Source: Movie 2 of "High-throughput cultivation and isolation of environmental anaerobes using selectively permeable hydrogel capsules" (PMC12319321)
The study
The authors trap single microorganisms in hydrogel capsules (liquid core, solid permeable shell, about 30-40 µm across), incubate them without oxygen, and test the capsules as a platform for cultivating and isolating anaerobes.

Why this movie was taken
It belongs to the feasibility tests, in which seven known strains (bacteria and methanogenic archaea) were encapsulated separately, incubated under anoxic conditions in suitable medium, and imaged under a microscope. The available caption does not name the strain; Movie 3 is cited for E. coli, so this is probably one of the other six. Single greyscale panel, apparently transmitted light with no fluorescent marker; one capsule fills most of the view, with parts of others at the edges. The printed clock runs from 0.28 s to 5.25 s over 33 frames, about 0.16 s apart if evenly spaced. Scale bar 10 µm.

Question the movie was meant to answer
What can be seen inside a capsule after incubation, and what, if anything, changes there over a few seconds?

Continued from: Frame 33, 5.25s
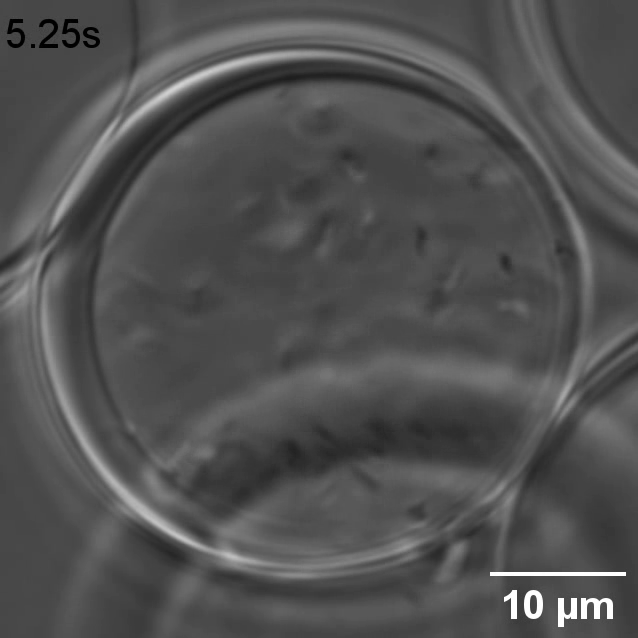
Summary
The capsule works as a tiny culture vessel: its shell retains whole cells, and should let nutrients and gases through, while its liquid core leaves them free to move. At 0.28 s the core holds one to two dozen scattered bodies, most of which later frames resolve as rods about 2 µm long. Between 0.75 and 1.06 s the cells move independently, some too fast for Brownian motion. By 1.67 s one rod has run about 5 µm in 0.6 s on an arc parallel to the shell, and headings diverge by 1.98 s, so self-propulsion explains the tracks better than flow. The longest run averages about 8 µm/s and single steps reach 12-15 µm/s; both miss any travel in depth. Probable reversals follow (around 1.98-2.29, 2.92-3.23 and 4.00-4.31 s), with pauses, swings and, at 2.61 s, alignment along the shell. One rod slides along the thin wall, turns back, parks for almost half a second and slides off again (2.61-4.31 s); another stays almost still at the top wall for nearly a second, then leaves. Rods repeatedly become round spots or fade as they tilt or change depth. The same mixture continues to 5.25 s, when more rods are visible over the curved band, while two wall-side bodies never move.

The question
The movie answers this partly. It clearly shows separate rods inside an intact, liquid-core capsule after incubation, and that what changes over five seconds is their position, orientation and depth. Motility is well supported by the lower-core run (1.06-1.67 s), the upper rod's return run (1.98-2.29 s) and the backward retracing at 2.92-3.08 and 4.00-4.15 s. At least some cells are therefore alive and energised, and none is seen crossing the shell. The movie cannot show growth, because there is no starting count and five seconds is too short. Nor can it show whether one founder produced these cells, which strain they are, or whether they are bacteria or archaea.

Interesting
1. Some rods back up along their own axis without swinging round (clearest at 2.92-3.08 and 4.00-4.15 s). This probably reflects motor reversal; fairly confident, though cells could be exchanged across depths. One backing rod then swung by about 80° at 4.47 s, resembling the flick of run-reverse-flick swimmers (PMC8478464). Fast three-dimensional tracking, with labelled flagella or archaella, would test both.

2. Rods follow the shell and can stop on it for a while (wall-parallel arc 0.90-1.83 s; thin-wall rod parked 3.53-4.00 s; top-wall cell held 3.39-4.31 s). The stops are stiller than expected for free rods, so brief attachment or swimming into the wall is likely; accumulation is not shown. Mapping cell density and dwell time against distance from the wall, with non-motile cells as controls, would test whether the shell biases where cells live.

3. Two wall-side bodies stay fixed, to within about 0.3 µm, while swimmers move around them. They could be attached cells, dead cells or debris; their immobility is clear, their identity unknown. Viability and DNA staining would separate these options, and hours-long imaging would show whether they divide or detach, perhaps founding wall-bound growth.

